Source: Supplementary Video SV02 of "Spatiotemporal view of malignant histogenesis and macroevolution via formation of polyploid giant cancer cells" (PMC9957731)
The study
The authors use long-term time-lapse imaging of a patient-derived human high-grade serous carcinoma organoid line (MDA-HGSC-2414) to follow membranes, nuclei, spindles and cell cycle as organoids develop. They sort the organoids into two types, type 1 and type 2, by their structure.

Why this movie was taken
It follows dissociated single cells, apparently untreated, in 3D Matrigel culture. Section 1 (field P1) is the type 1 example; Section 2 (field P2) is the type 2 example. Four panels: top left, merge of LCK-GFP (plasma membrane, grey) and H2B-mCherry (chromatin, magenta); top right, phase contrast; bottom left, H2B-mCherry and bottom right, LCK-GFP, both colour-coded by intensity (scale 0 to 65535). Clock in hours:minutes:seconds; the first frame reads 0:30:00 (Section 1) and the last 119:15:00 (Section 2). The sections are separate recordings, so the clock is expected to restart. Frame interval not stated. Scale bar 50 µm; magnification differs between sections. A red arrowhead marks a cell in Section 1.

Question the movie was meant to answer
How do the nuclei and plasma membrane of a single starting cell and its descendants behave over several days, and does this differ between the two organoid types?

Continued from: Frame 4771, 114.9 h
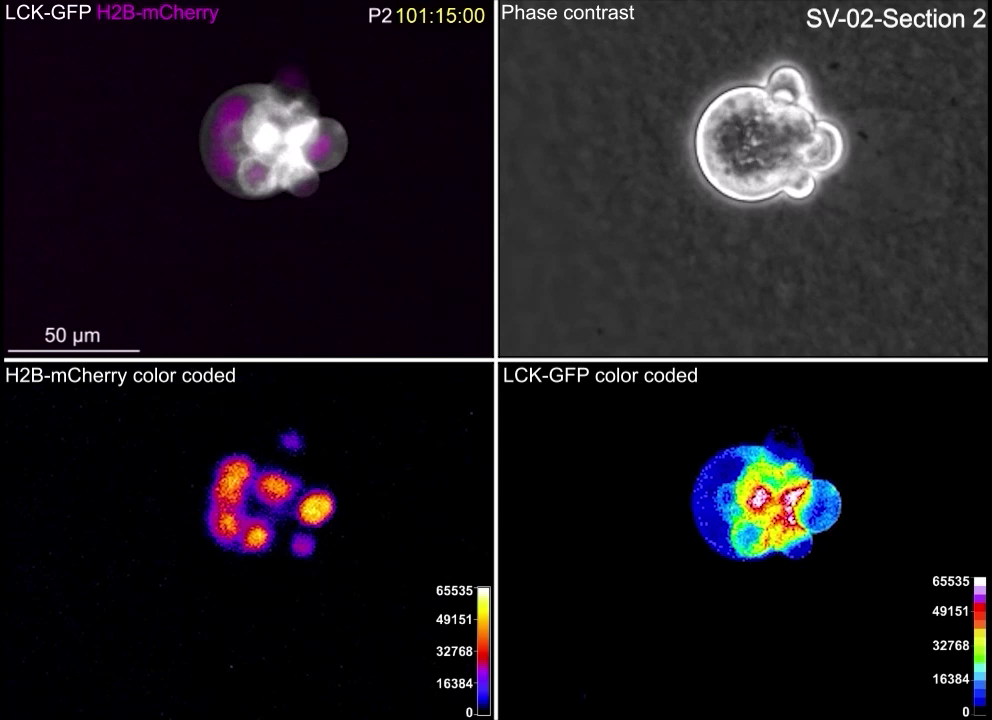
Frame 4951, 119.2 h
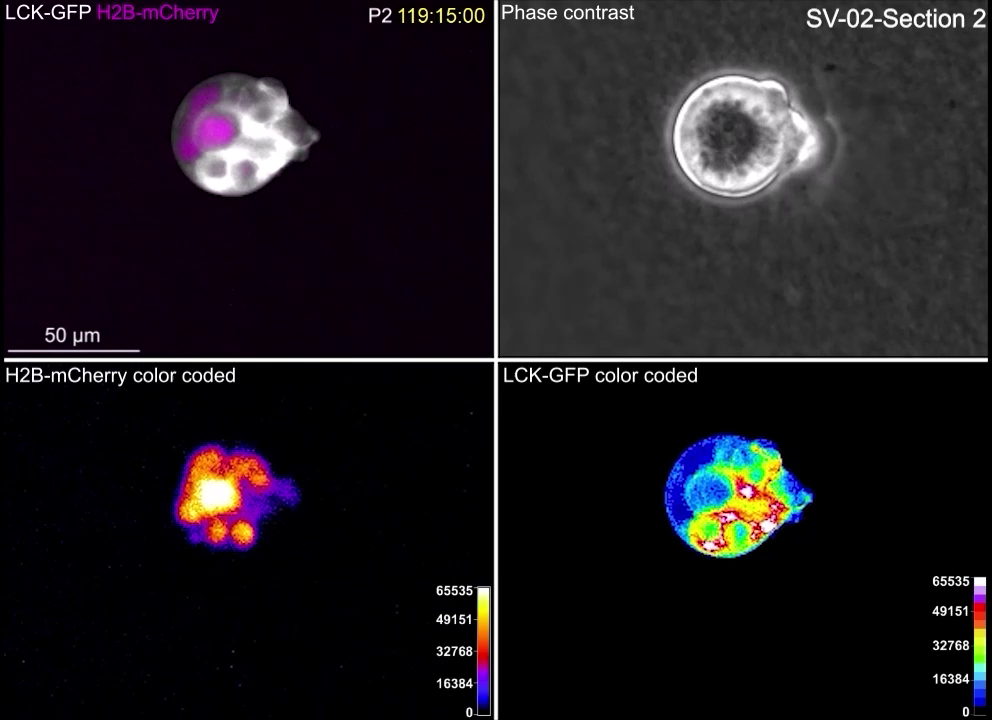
The type 2 descendants compact into a rounder cluster, mostly between 104:00 and 107:30, as the outer lobes are drawn into its outline. The most prominent lobe carries an H2B-rich nucleus at 102–103 h; as it flattens into the cluster at 104–105:45, a similarly bright nucleus appears deeper inside, so the cell was probably taken in rather than extruded. Stronger adhesion or cortical tension could do this, and rotation could hide part of it. The main body stays about 45 µm across.

LCK-GFP partitions now outline several nucleus-sized compartments, so most LCK-poor holes are cells. From about 112 h the brightest nucleus lies in a smooth, spherical compartment pressed into the pale dome, whose own dim nuclei are confined to a crescent around it. This is the geometry of a cell inside a cell, as in entosis [PMC10907354], although overlap in depth cannot be excluded.

The strongest LCK-GFP forms a branching, off-centre network, without the single core or ring of nuclei seen in type 1, and no lumen is resolved.

The enclosed nucleus saturates by 106:45 and stays bright to 119:15. Twelve hours without separation argues against ordinary mitosis; polyploidy, mitotic arrest or overlapping nuclei are possible. A tapered tip with weak H2B persists from about 110 h, perhaps a protrusion or a degenerating cell.

The record ends with type 1 more than twice as wide and more radial, but each type is represented by one organoid.

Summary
Single carcinoma cells in Matrigel survived isolation, divided and kept their daughters attached, so each rebuilt a multicellular organoid. The type 1 founder divided at about 17.5 h; its daughters divided at about 42 and 46 h, and further divisions were caught at 65, 68 and 72 h, most as two-way mitoses. LCK-GFP evened out in dividing cells and regathered afterward, and partitions followed. By 119 h about six or seven nuclei in focus ringed an LCK-GFP-rich core. In the second period divisions continued, and the cluster widened from about 78 to 110–115 µm, with wedge-shaped cells sharing a central, possibly apical, surface; no open lumen was proven.

The type 2 founder first extended an H2B-free lobe, then divided at about 35 h. From 56 h an LCK-GFP-rich cell sat in, left and re-entered a pale cell's concavity, and the rich cell divided at about 109 h. In its second period, divisions at 36 and 92 h and a disordered one in the pale dome at 75–78 h built a lobed cluster that compacted by 107 h, with a main body about 45 µm wide and an off-centre membrane network. Fragmented or persistent compact H2B bodies suggest cell death accompanied growth, especially in type 1.

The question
The movie answers partly. Type 1 descendants divided, partitioned and placed their nuclei around a membrane-rich centre, visible from 100 h and still present at the second-period start (29.8 h). Type 2 descendants kept unequal, eccentric membrane and scattered nuclei (90.0 and 119.2 h), with some cells apparently enclosed by others. Neither shows a resolved lumen.

A growth difference is less clear. Type 1 began dividing sooner and ended over twice as wide, but its founder was also larger, about 40 against 15 µm, so both widened roughly threefold. Blur, saturation, divisions out of focus, gaps of unknown length and one followed organoid per type prevent generalisation.

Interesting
Type 2 looks like cell-in-cell growth: a rich cell cupped by a pale one with a flattened nucleus (56–95 h, first period), and a round compartment inside a crescent of dim nuclei (112–119 h, second period). Entosis leaves a crescent-shaped outer nucleus, and inner cells can survive, divide or escape [PMC10907354]. Moderate confidence, since stacking in depth could mimic it. Test: confocal stacks with two membrane colours, and a ROCK inhibitor to block entosis.

The pale dome's mitosis at 75–78 h scattered chromatin into several bodies and left nuclei without visible partitions, and one enclosed nucleus stays exceptionally H2B-rich from about 107 h. Enclosed cells can disturb host cytokinesis and leave multinucleate hosts [PMC5505699], so polyploidy could arise here. Low confidence; condensation, arrest or overlap remain possible. Test: high-resolution stacks with DNA content, tubulin and cleaved caspase-3.

The type 1 founder and its nucleus look about twice as wide as type 2's (0.5 versus 61.0 h), so founder ploidy could shape architecture. Low confidence, since halo and saturated H2B enlarge profiles and the two scale bars cannot be checked against each other. Test: sort founders by DNA content and size, then score organoid type.

